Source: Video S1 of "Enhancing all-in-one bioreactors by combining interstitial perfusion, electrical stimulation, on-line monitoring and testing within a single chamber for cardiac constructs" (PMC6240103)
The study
The authors build a transparent culture chamber for engineered heart tissue that combines back-and-forth medium perfusion, electrical stimulation and optical access, and test it with neonatal rat heart cells in 3D collagen scaffolds.

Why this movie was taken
It tests on-line imaging of a construct left in its chamber during culture. Neonatal rat cardiomyocytes in Matrigel were seeded on a porous collagen sponge disk (about 8 mm across, 2 mm thick). A digital microscope mounted on the oscillating bioreactor views the disk through a glass window. It is a single colour view without a fluorescent marker. The chamber has PDMS pillars around the scaffold and two stainless steel electrodes. Culture day, stimulation condition, playback speed and frame interval are not stated for this movie; no clock or scale bar is visible in the supplied frames.

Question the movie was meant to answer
What can be seen of the construct's position, surroundings and activity while it stays in the chamber, and does any part of it move, where and in what pattern?

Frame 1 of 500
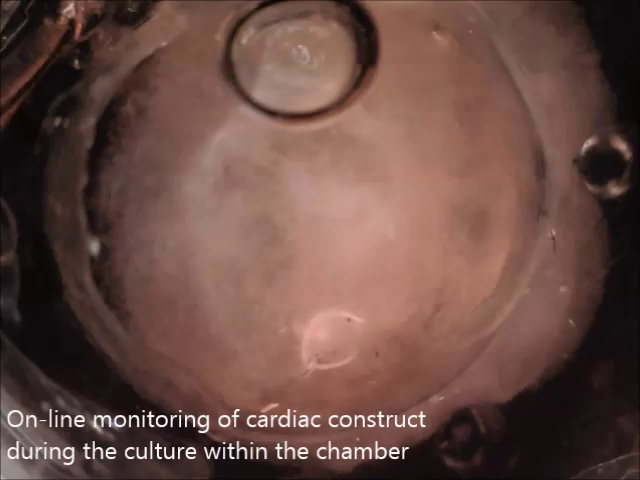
The construct is an engineered heart tissue: neonatal rat cardiomyocytes in Matrigel, held in the pores of a collagen sponge disk about 8 mm across. In such tissue, an action potential opens L-type calcium channels, calcium released from the sarcoplasmic reticulum drives actomyosin shortening, and gap junctions pass excitation between neighbours. The compliant sponge can then turn many small cell contractions into a visible tug. Perfusion back and forth through the pores supplies oxygen to these metabolically demanding cells, while the steel electrodes can pace them. The movie asks whether the cells have coupled well enough to move the construct, and where; rhythmic local deformation would suggest beating, whereas rigid drift of the whole disk would suggest the oscillating chamber or medium flow.

At the start, the disk sits intact in its chamber, pale pink and opaque, with a paler band around much of its margin and a dark gap along one side, where the edge may be freer to move. Its mottling probably reflects uneven matrix or cell density, but individual cells cannot be resolved. A dark-rimmed round body over one edge is probably a trapped gas bubble, which could disturb perfusion locally. A single frame cannot show whether the tissue is contracting or resting, or whether its cells are viable.

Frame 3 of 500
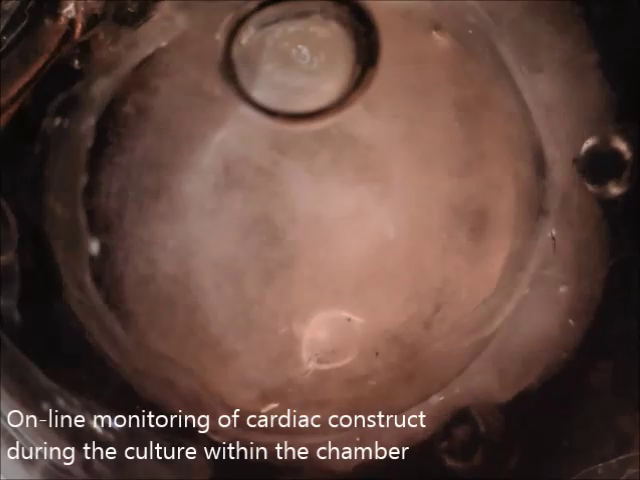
The construct shows no clear contraction over these two frames. The margin beside the dark gap holds its position against the paler surrounding band and the small bright spot there, and the gap keeps about the same width and extent. The bubble and the opposite margin also stay in place, so neither a local tug nor a rigid shift of the whole disk is evident. The slight softening of tissue texture and tone near the gap is within what video compression could produce, so I would not read it as shortening.

This pause is compatible with diastole, when calcium has been pumped back into the sarcoplasmic reticulum and the sponge's elasticity sets the resting shape. It is equally compatible with tissue that is not beating, or with cell shortening too weak to deform the collagen visibly. With no stated frame interval, so short a sample cannot separate these. The gap edge remains a useful place to look for a repeated inward pull and recoil.

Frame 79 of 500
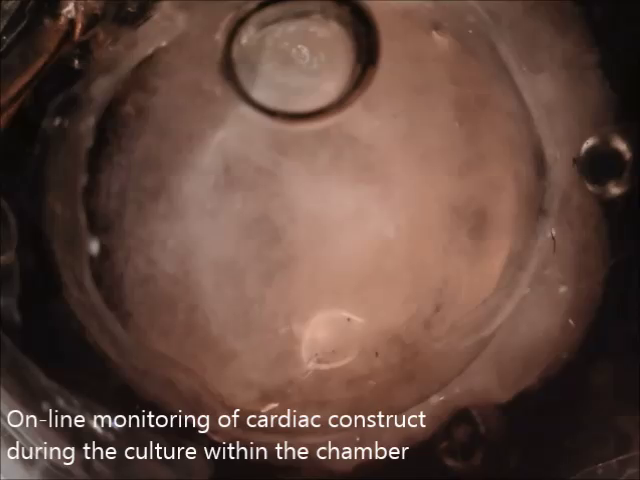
The construct holds its resting shape, with no twitch, no developing contracture and no net compaction over this longer stretch. The margin beside the dark gap stays in register with the surrounding band and its bright spot, and the small raised, pale-rimmed patch near the opposite edge from the bubble keeps its shape and spacing from its neighbours. The faint shifts in mottling and warmth of tone come and go without displacing any edge and without a repeating rhythm, so they do not report contraction.

A twitch in rat engineered heart tissue is brief, taking roughly 70 ms to rise and 90 ms to relax in one well-studied preparation (PMC4160570). Successive frames should still catch part of a strong beat if playback is near real time, so visible whole-disk beating is unlikely here. Twitches of a small cluster could remain too weak to survive the video compression, and tissue already held shortened from the start would look equally still.

The disk and bubble also keep their places in the chamber. Because the microscope rides on the bioreactor, this does not show that oscillation has stopped, only that any flow present is not visibly displacing the scaffold.

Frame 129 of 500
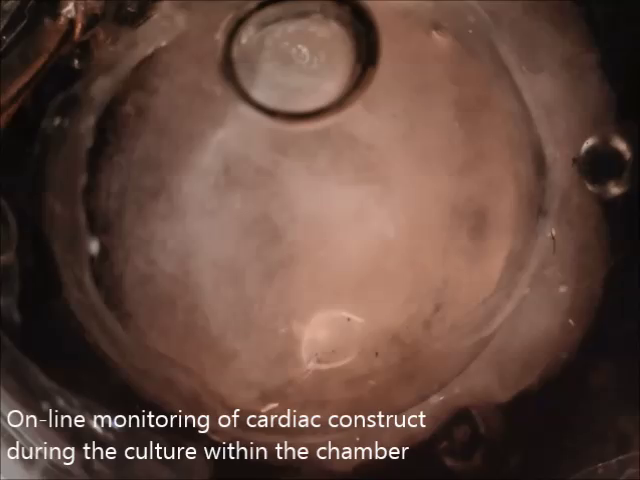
The construct again shows no visible contraction: the margin beside the dark gap, the raised patch and the darker mottles across the disk keep their spacing throughout this interval. Faint changes in tone over the paler central tissue are no larger than compression flicker and displace nothing.

Repeatedly finding the same shape makes frequent, strong, whole-disk beating less likely, but not infrequent or weak twitches. Cardiomyocytes could still be cycling calcium in small, poorly coupled clusters whose force the collagen sponge absorbs; without a calcium or voltage reporter, a still surface cannot tell this from electrical silence.

The bubble keeps its size and place over the edge, so it is neither visibly growing nor being cleared by perfusion.

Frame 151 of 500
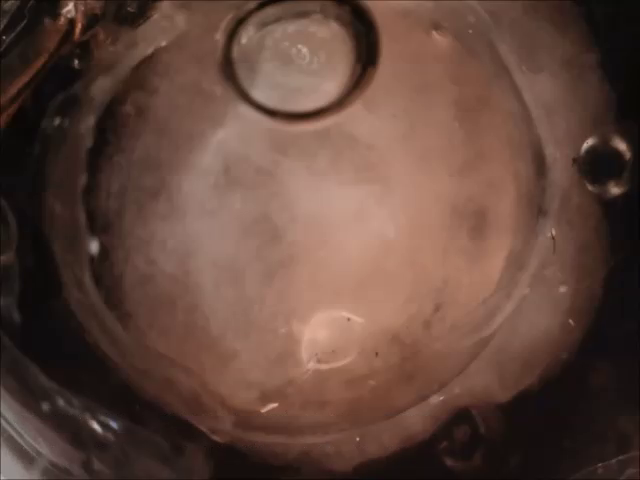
The construct remains at its resting shape, with no visible twitch or pull: the margin beside the dark gap, its bright spot and the raised patch hold their spacing throughout. The only real change is that the caption clears, uncovering the margin beyond the raised patch, so the altered appearance there is not tissue movement.

This newly visible margin runs unbroken, with no tear or obvious retraction, and the dark gap narrows away before reaching it, leaving tissue and surrounding band in apparent close contact. If that contact is mechanical, the disk is probably held unevenly. Cardiomyocytes pulling near the snug margin would work almost isometrically, building tension with little shortening, whereas those near the gap could shorten against a lighter load. Any beating might therefore show first at the gap edge, and stillness along the snug margin would be weak evidence against contraction there. A surface view cannot show whether the edge actually adheres.

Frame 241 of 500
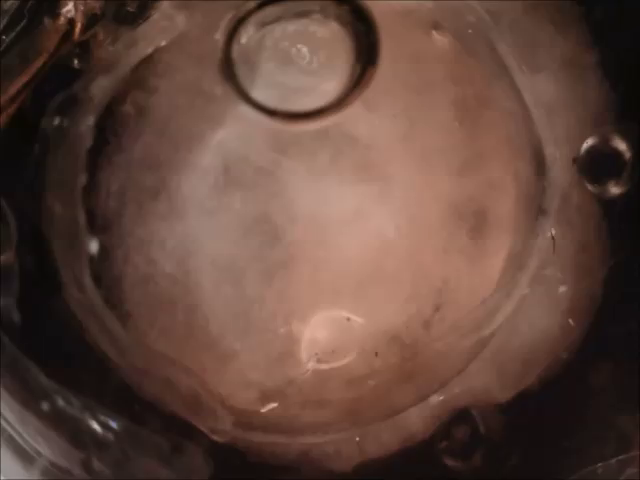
The construct shows no resolvable contraction over this interval. The margin beside the dark gap, where tissue may be freest to shorten, stays in register with the bright spot on the surrounding band, and the pale central tissue and raised patch keep their spacing. Small changes in texture and tone along the gap come and go without a consistent inward pull and recoil, so they are no evidence of a beat.

The stillness runs through successive frames, so it is not just a regular beat caught repeatedly in its relaxed phase. Visible compaction and strong, disk-wide beating are therefore both unlikely here. The cells could be electrically quiet for now: rat engineered heart tissue can alternate bursts of beating with silent periods of tens of seconds (PMC4160570). They could equally be twitching too weakly to stand out from the compressed image, and neither the frame interval nor the stimulation condition is known.

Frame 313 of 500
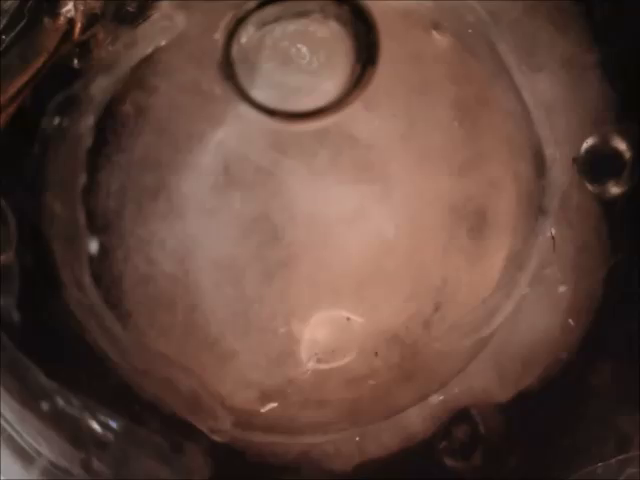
The construct stays at the same resting shape, with no visible twitch or slow pull. The notched tissue edge along the dark gap keeps its outline and its distance from the bright spot on the surrounding band, and the pale central tissue and raised patch stay in place. Slight changes in surface tone and in the bubble's rim come and go without moving any tissue edge, so they are not beats.

The stillness also bears on perfusion. Medium forced through a soft, porous sponge drags on its collagen, and a reversing flow could bow or squeeze the disk one way and then the other. No such sideways deformation appears, so any flow present is probably too gentle to distort the scaffold visibly, or bends it mainly along the viewing axis, where this camera is least sensitive. The same blind spot applies to contraction: cardiomyocytes thickening or dimpling the disk could leave its outline almost unchanged.

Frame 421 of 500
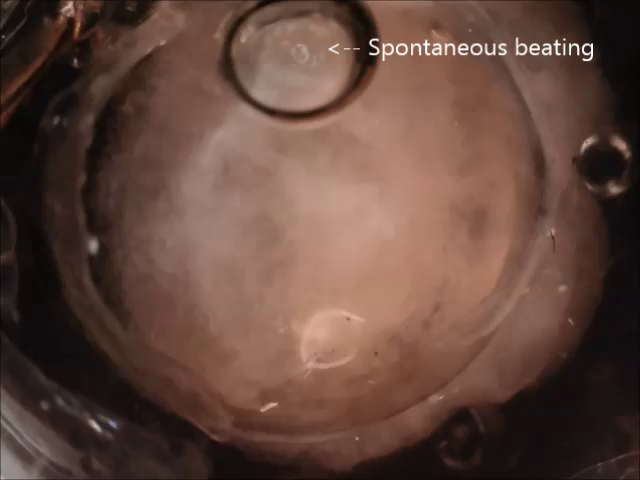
A small patch of the construct seen inside the bubble is now beating. Just after the last interval, around frame 317, the bright arc of the little ring there abruptly dims and loses its sharp outline, then brightens again. It repeats near frames 335, 351, 371, 385 and 405, about every 17 to 18 frames on average. The authors' label, which appears at frame 332, points to this spot and calls it spontaneous beating. The changing arc spans roughly 0.3 mm if the disk is 8 mm wide; the gap edge, pale centre and raised patch show no matching rhythm.

The ring hardly shifts sideways, so the tissue is probably dimpling or tilting its wet surface, turning a reflection away from the camera as the cells shorten. A pressure pulse from perfusion is less likely, because the bubble's rim does not move detectably with each event. The gaps between events vary from 14 to 20 frames, which fits an intrinsic focus better than strict pacing, although compression blurs the exact onset.

Neonatal rat cardiomyocytes can fire without pacing because weak inward-rectifier potassium current leaves their resting potential unstable, while pacemaker current and rhythmic calcium release can bring them to threshold. The rhythm's abrupt appearance could be the start of a burst, or ongoing weak beating that only now survives the video encoding.

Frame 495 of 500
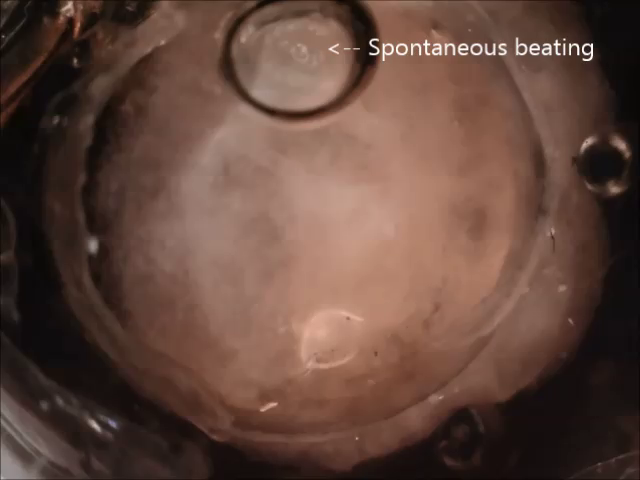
The patch inside the bubble keeps beating to the end. Its bright arc dims near frames 425, 443, 459, 475 and 493, at much the same interval as before, and this last frame catches it still dim, early in a recovery. Each dimming develops within a few frames and usually regains half its brightness in two to four more, as expected of a quick twitch and recoil. No beat-locked movement is detectable at the gap edge, the pale central streak or the raised patch, so the visible beat stays local. A very slow common drift is shared by tissue, bubbles and electrode, so it is not compaction.

The cells at the bubble evidently still have enough ATP to pump calcium and cycle myosin, so any perfusion disturbance there has not silenced them. The beat may stay local because a small firing cluster must supply current to many quiescent neighbours. Partial isolation can help such a cluster survive: in engineered pacemaker tissue made from neonatal rat cells, reduced coupling and physical separation helped the source escape the electrical load of its surroundings and drive them (PMC6864514). Isolation that is too complete, across cell-poor collagen, would stop the impulse leaving. Equally, excitation may cross the disk while the collagen hides the shortening. The movie therefore supports a mechanically stable construct with a locally rhythmic focus, but does not establish tissue-wide coupling.

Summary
The construct relies on cardiomyocytes that fire action potentials, release calcium and shorten, and on gap junctions that spread excitation so many small contractions can add up to a tug on the collagen sponge. Perfusion supplies the oxygen this work needs. Time can only be given as frame number.

At frame 1 the disk lies intact in its chamber, with a dark gap along one margin and a probable gas bubble over another. Up to frame 313 the gap edge, pale central streak and raised patch hold their places and nothing pulses, so there is no developing contracture, progressive compaction or flow-driven sideways distortion. The caption's disappearance at frame 151 exposes an unbroken margin. From about frame 317 a small ring of tissue seen inside the bubble begins to dim and recover rhythmically. Eleven such events follow by frame 493, about every 17 to 18 frames, and the authors' label, from frame 332, marks this spot as spontaneous beating. Elsewhere the disk stays still.

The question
The movie answers this partly. It clearly shows the construct's position and surroundings: an intact disk, closely bordered along much of its margin, separated by a gap on one side and overlain by a stationary bubble. Activity is visible in one place, a patch roughly 0.3 mm across seen through or touching the bubble. Its bright arc fades quickly and usually regains half its brightness in two to six frames, with intervals of 14 to 20 frames. The ring hardly moves sideways, so the motion is probably a tilt or dimpling of the surface. No other part of the disk moves in step. Without a stated frame interval the rate cannot be given in beats per minute. The movie cannot say whether excitation reaches the rest of the disk, or whether weaker beating preceded frame 317 and was lost in compression.

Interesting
First, the beating is visible only inside a persistent bubble. The bubble might supply oxygen locally, alter mechanical load, or simply provide a reflecting surface that reveals tiny tilts invisible elsewhere. I lean toward the last, because the signal is a fading reflection with almost no sideways shift. Removing or moving the bubble while recording calcium and local oxygen would separate these.

Second, the rhythm appears abruptly after more than 300 quiet frames and is slightly irregular. This could be the start of a burst: rat engineered heart tissue can alternate bursts of beating with silent pauses (PMC4160570). It could also be ongoing weak beating that video encoding had suppressed. My confidence in the rhythm is high, but low in its apparent onset. Uncompressed recording over several minutes, with the pacing signal logged, would decide.

Third, the pale streak and darker mottles stay fixed, so they probably mark lasting differences in matrix, cell density or thickness. Cell-poor areas could confine the beat, though partial isolation can also protect a small pacemaking cluster from its quiescent surroundings (PMC6864514). My confidence is moderate for structural origin, low for conduction block. Mapping voltage or calcium, then staining the same disk for troponin and connexin 43, would test both.

